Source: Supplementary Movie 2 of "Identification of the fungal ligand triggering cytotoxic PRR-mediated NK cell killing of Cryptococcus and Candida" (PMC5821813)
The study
The authors ask which component of the fungal cell wall is recognised by the receptor NKp30 on natural killer (NK) cells, which can kill Cryptococcus and Candida. They use YT cells, a human NK cell line, and polystyrene beads with or without fungal polysaccharides attached as simplified targets.

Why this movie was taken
It is the unconjugated-bead condition, in which the beads carry no β-1,3-glucan; other movies use coated beads. According to the text, the YT cells express MAP4-GFP (microtubule-associated protein, green) and are loaded with Lysotracker Red DND-99, which labels the granules; overlap can look yellow or orange. Fluorescence is overlaid on a transmitted-light image. Single panel: a small cropped image on a black background. Printed scale bar 30 µm; no clock. The description gives 5 s between images and 2 h 7 min in total, but this does not match the number of frames in the file, so exact timing is uncertain.

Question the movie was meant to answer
How are the labelled granules distributed in a YT cell near unconjugated beads, and does their arrangement relative to one another or to a bead change over time?

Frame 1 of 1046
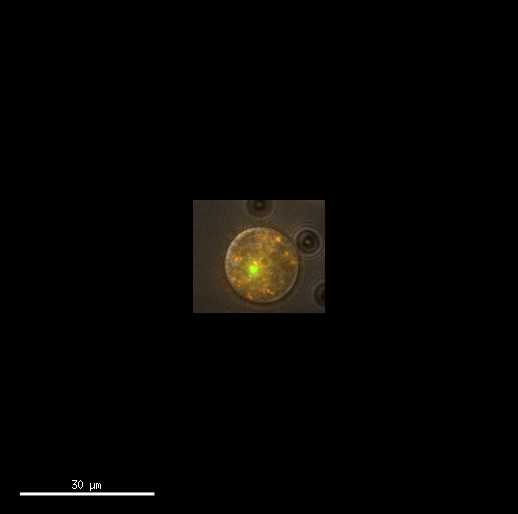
The YT cell is an NK-like killer whose weapons are its lytic granules, acidic secretory lysosomes that in NK cells carry perforin and granzymes. Lysotracker marks them by their acidity, so other acidic endosomes and lysosomes may be included. MAP4-GFP binds microtubules, and its single intense spot is most likely the microtubule-organising centre (MTOC), where microtubules converge.

In other NK-cell work, signalling from an activating receptor first draws granules along microtubules to the MTOC by dynein, then the MTOC and its granules move to the contact site, where the granules can be released. Here the beads carry no β-1,3-glucan, so the movie tests whether mere proximity or contact with polystyrene starts either step.

At the outset the granules are dispersed: Lysotracker puncta sit in small groups around the cell periphery, with only a few beside the MTOC. The MTOC lies off-centre, on the side away from the nearest bead, which is about 5 µm across and sits at or very near the cell edge. A few puncta lie beneath that edge, but similar groups occur elsewhere, so they show no clear bias toward the bead. The cell is round, about 16 µm wide, without a visible protrusion or flattened contact, consistent with an unpolarised, probably unstimulated state.

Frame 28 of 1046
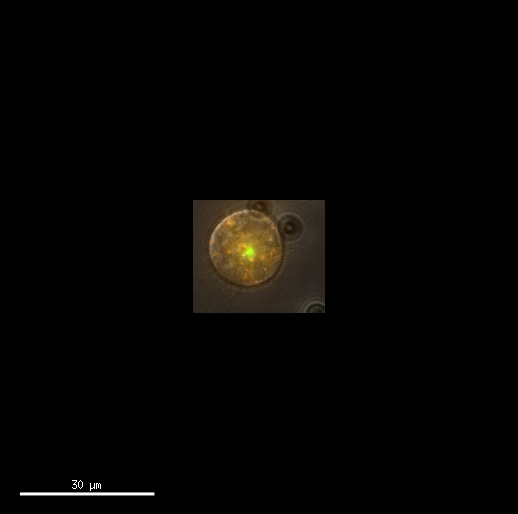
The YT cell keeps its granules mostly dispersed while its MTOC shifts by roughly 2-3 µm, from off-centre on the far side of the cell to near the middle. This brings the MTOC somewhat closer to the nearest bead, but it stops well short of the contact edge. Rolling of this round cell, which also drifts, could produce part or all of the shift, so directed polarisation is not established.

Lysotracker puncta regroup from frame to frame, probably by motor-driven travel along microtubules plus movement through the focal plane. By the end several flank the MTOC, yet others remain at the periphery, and none accumulate under the bead.

The bead is not held at a fixed site: it slides around the cell margin, overlaps the edge and then lies outside it again, so the contact is loose or the bead is simply jostling nearby. The edge facing it now looks slightly flattened, which could be brief mechanical contact; an activating synapse is not evident.

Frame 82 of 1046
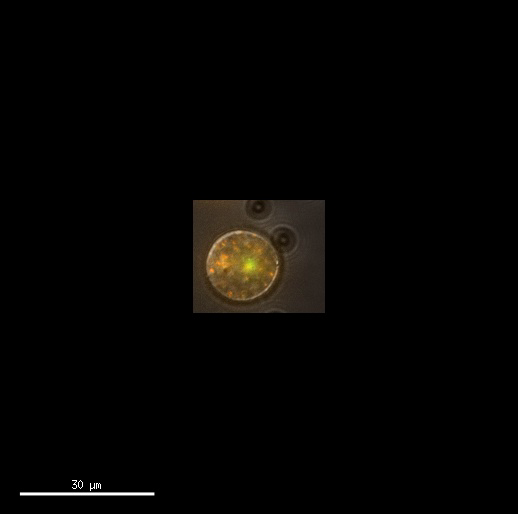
The YT cell still shows neither step of an activation response: its granules do not converge on the MTOC, and the MTOC does not reach the bead contact. Several Lysotracker puncta flank the MTOC early in the interval, but most then lie elsewhere. A loose group persists about 5 µm from the MTOC, on the side away from the bead, while other puncta remain scattered at the periphery. Outward kinesin-driven transport could contribute, as could cell rotation or granules entering focus.

The MTOC stays within about 2 µm of the cell centre, but turns to the bead side, probably with the whole cell. Its MAP4-GFP spot becomes dimmer and more diffuse, probably from defocus or bleaching, so microtubule loss cannot be inferred.

The nearest bead stops moving early in the interval and then keeps its place beside a second, stationary bead, so it has probably settled on the substrate. From then on contact changes because the cell moves: it wanders over the bead, overlapping it by up to 3 µm, and ends just clear of it. A free bead passes close to another edge and leaves. The cell is round again, so the earlier flattening was transient, as expected without engaged activating receptors.

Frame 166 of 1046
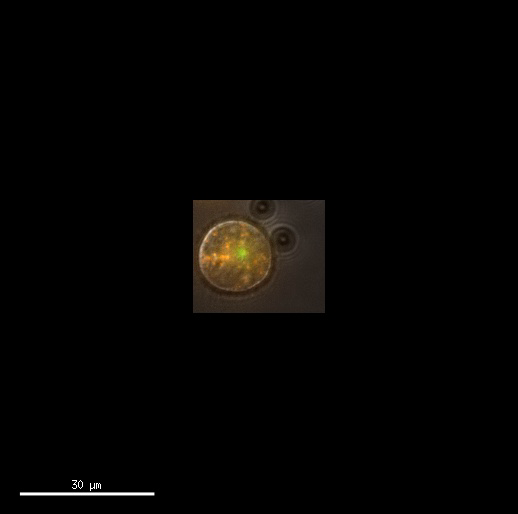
The YT cell still shows no activation-like polarisation: its MTOC sits about 2-2.5 µm from the cell centre on the bead-facing side but comes no nearer the contact, and its granules neither converge there nor gather under a bead. Lysotracker puncta persist mainly on the side away from the nearest bead, ending as a row pointing from the periphery toward the MTOC. Such a row could be granules travelling along a shared microtubule bundle, but the direction of transport is unclear.

Midway, a smooth, granule-poor region becomes visible beside the MTOC, probably the nucleus, which excludes granules and would confine them to the surrounding cytoplasm. At the same time the MAP4-GFP spot sharpens and brightens, then blurs again, so its earlier dimming was mostly focus or cell rotation rather than bleaching.

The nearest bead stays in place while the cell wanders over its edge and away, opening a gap of about 2 µm before drawing close again. Another bead briefly meets the opposite edge, where puncta were already present, so recruitment is not indicated.

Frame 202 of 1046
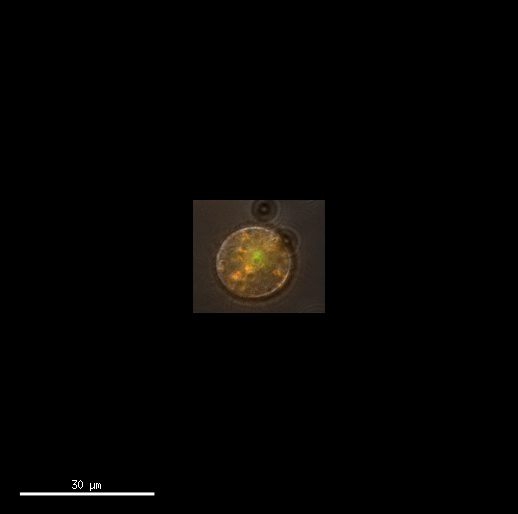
The YT cell stays close to or touching the nearest bead for most of this interval, wandering over it, backing to its edge and overlapping it again, and it also passes over a second bead. Neither encounter produces polarisation. The MTOC remains within about 2 µm of the cell centre, still several micrometres from the bead, so proximity or loose contact with polystyrene seems insufficient to draw it in. Late in the interval the MTOC swings around the centre, away from the direction of the bead, probably as the cell turns.

The earlier row of granules breaks up quickly. Lysotracker puncta then form a brighter group near the periphery on the side away from the nearest bead, and by the end part of that group extends toward the MTOC while others lie elsewhere at the margin. This mixed arrangement fits two-way motor transport, with cell rotation and focus contributing, rather than sustained dynein-driven convergence.

Round bodies about 1-2 µm wide, glimpsed earlier, are now prominent, one beside the MTOC. They lack obvious Lysotracker filling, so they may be weakly acidic vacuoles or lipid droplets; their identity is uncertain.

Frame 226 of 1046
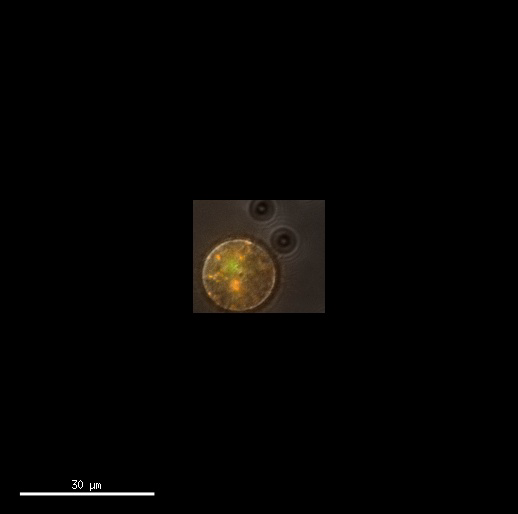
The YT cell gathers some of its granules into one compact clump, but not at the MTOC and not toward the bead. Early in the interval, the Lysotracker groups on the side away from the nearest bead draw together into a clump that persists to the end, about 4 µm from the MTOC. Dynein could have carried granules inward, with crowding, tethering or the nucleus then holding them short of the MTOC; cell rotation could also line up separate groups. Other puncta keep changing position around the periphery, so this is not general convergence.

The cell meanwhile drifts off the nearest bead, from overlap to a gap of about 2 µm, while the bead hardly moves. Its MTOC stays within about 2-3 µm of the cell centre and ends farther from the bead. The easy separation and round outline fit the lack of a stable synapse on uncoated polystyrene.

One round body remains beside the MTOC throughout, suggesting a vesicle or vacuole held in the centrosomal region.

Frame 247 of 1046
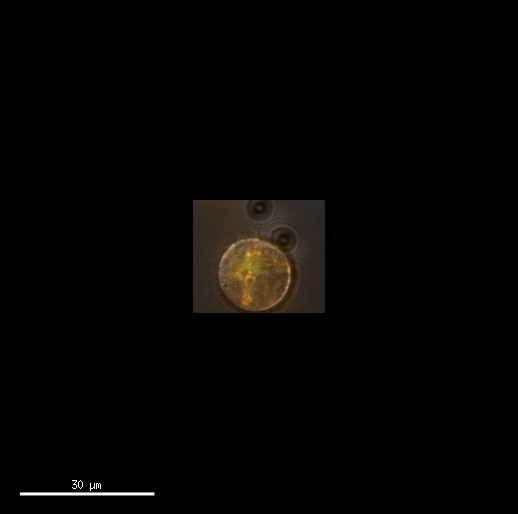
The YT cell disperses its granule clump instead of delivering it to the MTOC. The clump stays compact at first, then stretches into a row about 7 µm long running from beside the MTOC toward the periphery. By the end, one group lies near the margin, about 7-8 µm from the MTOC, while others remain close to it. Kinesin-driven outward transport along a microtubule bundle could do this, though cell rotation could also spread the group across the focal plane. Either way, the clump was not a lasting step toward convergence. The row borders a smooth, granule-poor region, probably the nucleus, which may channel granules along its edge.

The cell drifts back about 3-4 µm to touch or overlap the nearest bead. Its MTOC comes closer by about as much but stays roughly 2 µm from the cell centre, so the cell carried it rather than polarising. Lysotracker puncta gather at the margin several micrometres from the bead contact, but they appeared before the edge reached it, arguing against contact-triggered recruitment.

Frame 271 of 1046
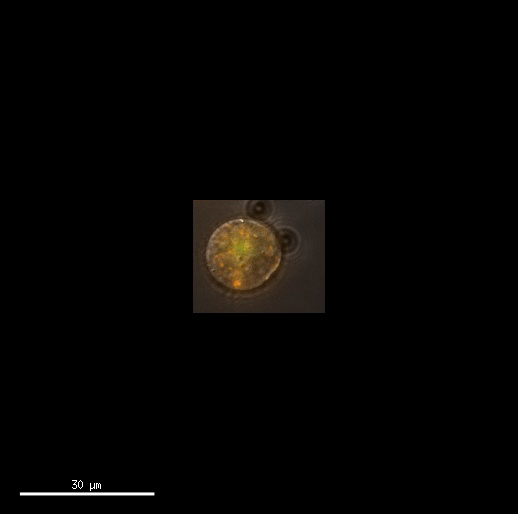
The YT cell keeps a store of granules at the margin away from the beads instead of bringing it to the MTOC. The outer end of the earlier row condenses into a compact, bright Lysotracker group beside the granule-poor, probable nuclear region. It stays about 7-8 µm from the MTOC, and smaller puncta remain scattered elsewhere. Crowding between nucleus and cell cortex, or tethering, could hold it there, although focus may exaggerate its compactness.

Midway the cell overlaps the nearest bead, and a few puncta appear beside it. They do not build into a lasting cluster before the cell slips back to the bead's edge, so this is more likely passing granules than sustained recruitment. As the cell presses over the bead its outline also bulges, and the margin between bead and nucleus straightens, with two bright puncta briefly lying along it 6-9 µm from the bead's centre. Such bending without a matching shift of the MTOC looks like mechanical deformation or cortical contraction, not a synapse. The cell also moves up to the second bead, again without polarising. Its MTOC stays within about 2-3 µm of the cell centre and ends slightly farther from the first bead, while MAP4-GFP sharpens and then blurs, as before. The probable nucleus remains beside the MTOC, suggesting limited cell rotation over this interval.

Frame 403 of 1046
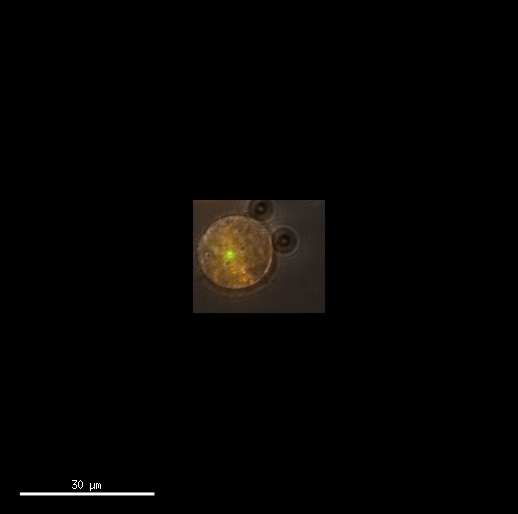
The YT cell loosens its peripheral granule store without delivering it to the MTOC or to a bead. The compact Lysotracker group first persists, then spreads into a column reaching toward the MTOC. Midway, several puncta flank the MTOC, but they disperse, and a similar row re-forms before ending as a loose group about 4-7 µm from it. Repeated assembly and loss of the row fits back-and-forth motor transport along shared microtubules better than a durable tether, although cell rotation and focus could contribute. In unstimulated NK cells most lytic granules are mobile, and their movement in the cytosol needs microtubules (PMC2943471), so this traffic does not by itself signal activation.

The cell backs off the nearest bead, overlaps it by more than 3 µm, separates and returns to its edge. Early on, a few puncta lie at the bead-facing margin, including before renewed overlap, and then vanish, so stable recruitment is not seen. The MTOC swings toward the bead side, then away, back and away again, ending about 2-3 µm farther from this bead on the far side of the cell centre; a granule-poor region, probably the nucleus, now occupies much of the bead-facing half. MTOC and nucleus change sides together, so the cell has probably rolled round rather than moved its MTOC in response to the bead. The final sharp MAP4-GFP spot again points to refocusing, not necessarily new microtubule assembly.

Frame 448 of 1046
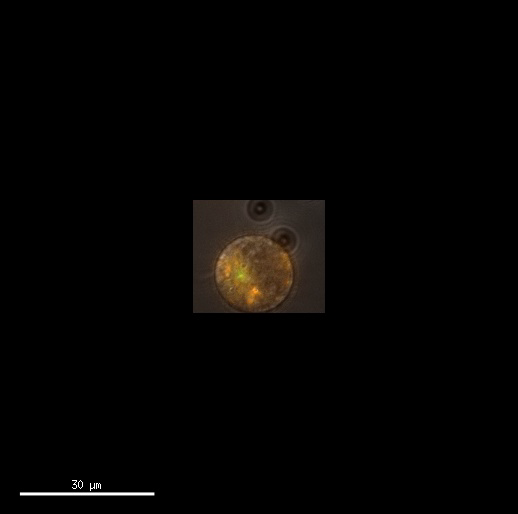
The YT cell sorts its granules into three groups around a large granule-poor region, probably the nucleus, but still does not polarise toward the bead. The row beside the MTOC draws together midway into a compact Lysotracker clump about 3-4 µm from it, then loosens and ends about 5 µm away. A second group collects on the far side of the MTOC, while MAP4-GFP becomes a faint aster, so granules probably cluster along microtubules in the cytoplasm flanking the nucleus.

The third group deserves caution: puncta appear along the margin on the bead's side, and the nearest end close to the bead. They span about 6 µm of cortex and are not focused on the contact, so granules in the thin rim outside the nucleus, brought into view by transport or rotation, are more likely than recruitment.

The cell drifts about 5 µm, leaving the second bead and overlapping the nearest one's edge. Its MTOC remains about 12-13 µm from that bead's centre, on the far side of the probable nucleus.

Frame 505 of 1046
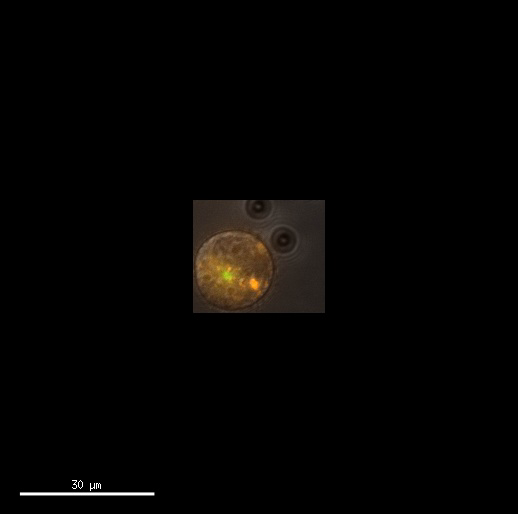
The YT cell recondenses one granule store away from the MTOC, so convergence still fails. The Lysotracker group bordering the probable nucleus forms a short row, tightens about 4 µm from the MTOC, then strings outward and ends as a bright clump about 6 µm away. A few puncta remain beside the MTOC, while the group on its other side brightens, then becomes diffuse. Two-way motor transport fits these reversals. The probable nucleus and the clump also shift around the MTOC in the same sense, so some cell rotation is likely.

A small group at the bead-facing margin recurs, brightest as the cell backs off, then fades. This weakens the earlier view of it as merely passing granules: local retention at the cortex is possible, but intermittent focus could also explain it, and the MTOC does not follow.

The cell drifts about 4 µm, leaving a gap of nearly 2 µm to the bead. Its MTOC ends roughly 2 µm farther from the bead yet nearer the cell centre, so the cell carried it away.

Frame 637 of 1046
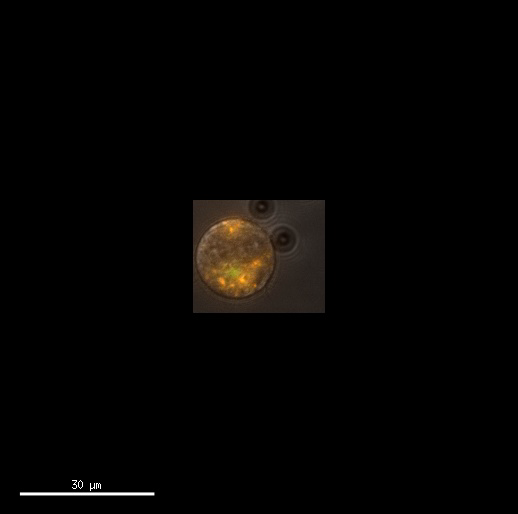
The YT cell brings more of its granules into the cytoplasm around the MTOC, but loosely. The compact peripheral clump is gone early on, and the Lysotracker puncta spread through the region between the probable nucleus and the opposite cell margin. Several end about 2.5-3 µm from the MTOC, others 5-6 µm away. Dynein could be drawing some inward, but crowding beside the nucleus could give the same pattern, so this falls short of tight convergence.

The group once at the bead-facing margin now brightens at the pole across the nucleus from the MTOC, about 12 µm from the nearest bead's centre. The MTOC shifts around the cell in the same sense, so cell rotation probably carried both. This argues against my earlier suggestion of retention at the bead-facing cortex.

The cell touches or overlaps the bead through most of the interval. Its MTOC nevertheless ends about 3 µm from the cell centre, on the side away from the bead, so contact with bare polystyrene still does not polarise it.

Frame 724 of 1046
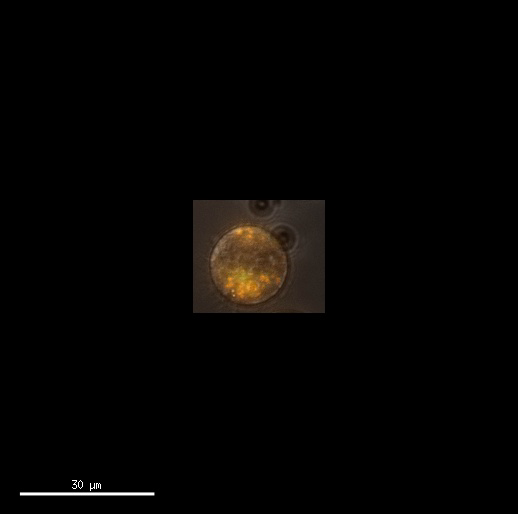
The YT cell holds its granules in the cytoplasm on the MTOC's side of the nucleus, rearranging them without tight convergence. Lysotracker puncta first bunch about 3 µm to one side of the MTOC. They then open into an arc around a smooth round body roughly 2 µm wide, and end as a loose field about 2-5 µm from the MTOC, mostly between it and the margin. The nucleus, MTOC and far-pole granule group keep nearly the same alignment, so this reshuffling probably reflects transport more than rotation, with focus contributing. The round body could be a large, weakly acidic vacuole that granules pack around or dock with; fusion is not seen.

In the second half, fine hair-like projections stand out from the cell margin, mainly on the side away from the bead. They are probably filopodia, microvilli or retraction fibres, by which the cell may be gripping the substrate. Focus could have hidden them earlier.

The cell drifts about 3 µm and increasingly overlaps the nearest bead's edge. Its MTOC comes about 1 µm closer, less than the cell's own movement, and stays roughly 3 µm from the cell centre on the side away from the bead. The far-pole group comes nearer mainly because the cell carries it, and no puncta focus on the contact. Sustained touch still leaves the cell unpolarised.

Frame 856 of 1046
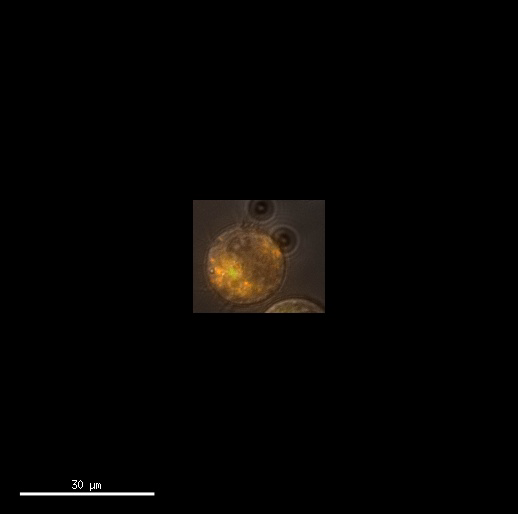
The YT cell brings a granule group close to the bead mainly by turning, not by polarising. The group across the nucleus, the nuclear region and the MTOC shift around the cell in the same sense, by roughly 30-60°, which points to whole-cell rotation. This carries the group from about 9 µm to 3-4 µm from the bead's centre, while the MTOC stays on the opposite side of the nucleus and ends about 1 µm farther from the bead. The group turns farther than the MTOC and spreads along the margin, so some local transport or capture at the contact cannot be excluded.

Most other granules surround the MTOC loosely. Midway they form bright clumps about 3-4 µm from it, some ring-like, perhaps granules packed around weakly acidic vacuoles; these then reshuffle without collapsing onto the centre. MAP4-GFP sharpens to a compact spot, probably as rotation brings the MTOC into focus. The cell first overlaps the bead more, then slips back to its edge, so no stable synapse is apparent.

Fine projections now ring much of the margin, and the cell shifts less than half as far between images as at the start, consistent with growing adhesion to the substrate. A second cell, also carrying MAP4-GFP signal, arrives a few micrometres away and stays near. The granules do not gather on its side, but the bead is no longer the cell's only neighbour.

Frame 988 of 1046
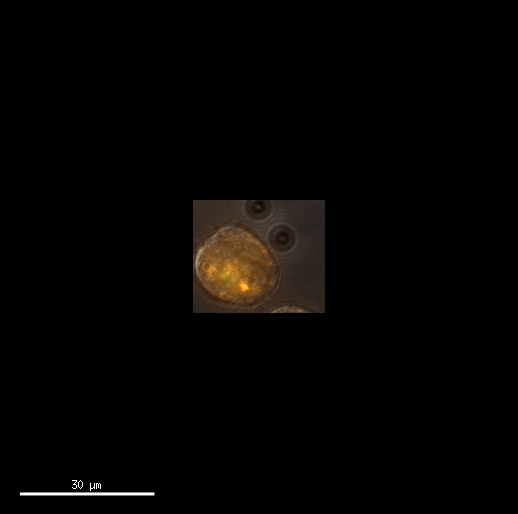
The YT cell draws its granules closer to the MTOC than at any earlier stage since it settled beside the bead, but on the side away from the bead. Through most of the interval the Lysotracker signal forms one patch around the MTOC, with its punctate signal averaging about 3.5-4.5 µm from it instead of about 5; toward the end the patch opens into flanking groups, and one condenses into a bright clump about 4-5 µm away. Blur exaggerates the tightest moment. This is best read as partial, reversible convergence. In other NK-cell work, granules can converge before the cell commits to killing, even at inhibitory contacts or with IL-2 alone (PMC9088006), so gathering need not mean that the bead activated this cell.

The bead-side granule group first sits along the margin about 6 µm from the bead's centre, then fades. When the cell presses onto the bead again, short bright streaks reappear at that cortex, and they thin to dim puncta as it backs off. Brief local capture is possible, but contact also brings that rim into a different focus.

The cell moves little now, perhaps held by its projections. Its outline becomes angular, with a straighter bead-facing side, while a clear, organelle-poor margin bulges out elsewhere, probably a bleb or lamella from cortical contraction and spreading. The cell ends with a narrow gap to the bead, and the MTOC remains about 3 µm from the cell centre, opposite it, so this shape change is not accompanied by polarisation.

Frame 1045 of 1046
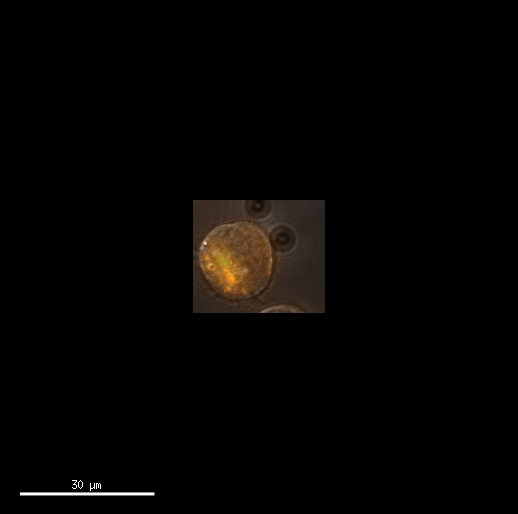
The YT cell ends the movie with its granules still gathered loosely around the MTOC on that side of the nucleus, and still not directed at the bead. The bright Lysotracker clump about 4-5 µm from the MTOC breaks into smaller groups, which finish as a band beside the MTOC reaching out to the margin. Some puncta border round bodies 1-2 µm wide, again suggesting crowding around weakly acidic vacuoles.

Midway, a short streak of Lysotracker signal brightens at the cortex beside the bead, then almost disappears while the cell still touches it. It repeats the streaks seen at the previous contact, so local capture is possible, but brief passage or a focus change is as likely; neither stable retention nor granule release is shown. One isolated punctum also enters the clear margin away from the bead and is lost from view as that margin draws back in, which fits granules following the moving cortex rather than a target.

The MTOC stays about 14 µm from the bead's centre and 3 µm from the cell centre, across the nucleus. The outline becomes rounder, so the angular shape was transient. For this one cell, repeated contact with bare polystyrene produced no sustained polarisation, as expected if it engages no activating receptor strongly enough.

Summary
An activated NK cell typically draws its lytic granules along microtubules to the MTOC, then moves both to the target contact (PMC9088006). This YT cell beside uncoated polystyrene shows partial, reversible granule gathering late on, but no polarisation to the bead. The file gives no reliable clock; 1046 frames at 5 s would be about 87 min, against the stated 127 min.

At frame 1 the Lysotracker granules are scattered around the periphery and the MTOC is off-centre. The bead settles by about frame 37; afterwards the cell moves over and off it. Through frames 28-202 the MTOC lies within about 2.5 µm of the centre, mostly on the bead side, while granules regroup. Between frames 226 and 505, granules repeatedly form clumps or rows about 4-8 µm from the MTOC and disperse again, probably through two-way motor transport, with rotation and focus contributing. By frame 403 the cell has rolled so that the probable nucleus lies largely between MTOC and bead, and by frame 637 most granules occupy the cytoplasm on the MTOC's side. The cell meanwhile calms, from about 1 µm of movement per two frames to about 0.25 µm, and shows fine projections from about frame 680; a second cell stays near after frame 729. Rotation probably brings another group near the bead by frame 856, but it fades by 988. From about 880 to 965 granules lie closest to the MTOC, then spread into a loose band by 1045.

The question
The granules start dispersed, and their arrangement changes continually. They end more gathered, on the MTOC's side of the probable nucleus (frames 637, 925 and 1045), without staying tightly converged. Relative to the bead, neither granules nor MTOC polarise lastingly despite repeated contact or overlap (frames 202, 403 and 1045). The main granule mass ends farther from the bead, about 13 µm against about 11 µm at the start. In the companion β-1,3-glucan movie, the same measurement falls from about 10 to under 6 µm as one compact granule cluster comes to lie beside the bead. Bead-side groups at 448, 856, 969 and 1021 are transient or explained at least partly by rotation or focus.

The movie answers clearly that this cell shows no sustained polarisation, but only partly how granules move, because a single focal plane mixes transport, rotation and focus. With one cell per movie, it cannot alone show that β-1,3-glucan or NKp30 is needed.

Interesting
Granules clump away from the MTOC, then scatter (frames 226, 271 and 505), yet gather around it late (about 880-965) while facing away from the bead. Granules are mobile along microtubules even in unstimulated NK cells (PMC2943471), so balanced dynein and kinesin transport, crowding beside the nucleus or tethering could explain the clumps. The late gathering could be slow priming, contact with the substrate or neighbouring cell, or blur. I am fairly confident of the patterns, not of their cause. Fast 3D tracking with a nuclear stain, plus motor inhibition, and cells with no bead would separate these.

Bright streaks appear at the bead-side cortex when the cell presses on the bead (frames 969 and 1021) and vanish again. This could be brief local capture, or a rim brought into focus by contact. Confidence is low; membrane and granule imaging in 3D, with a degranulation reporter, would decide.

Granules border round bodies 1-2 µm wide, with ring-like groups between frames 724 and 856 and bordering puncta at 1045. These could be weakly acidic vacuoles, lipid droplets or swollen endolysosomes, perhaps from imaging stress, although such bodies are present from the start. Confidence is low to moderate; LAMP1, lipid and pH probes, with low-light controls, would test this.

The MTOC lies on the bead side in frames 45-200, but across the probable nucleus from the bead from frame 403 onward, even as the cell touches it. This could be chance orientation in a loosely held, rolling cell that later adheres, or a resting polarity that bead contact does not override. The geometry is fairly clear, its meaning uncertain. Measuring nucleus-MTOC axes in many cells with no, bare or coated beads would decide.

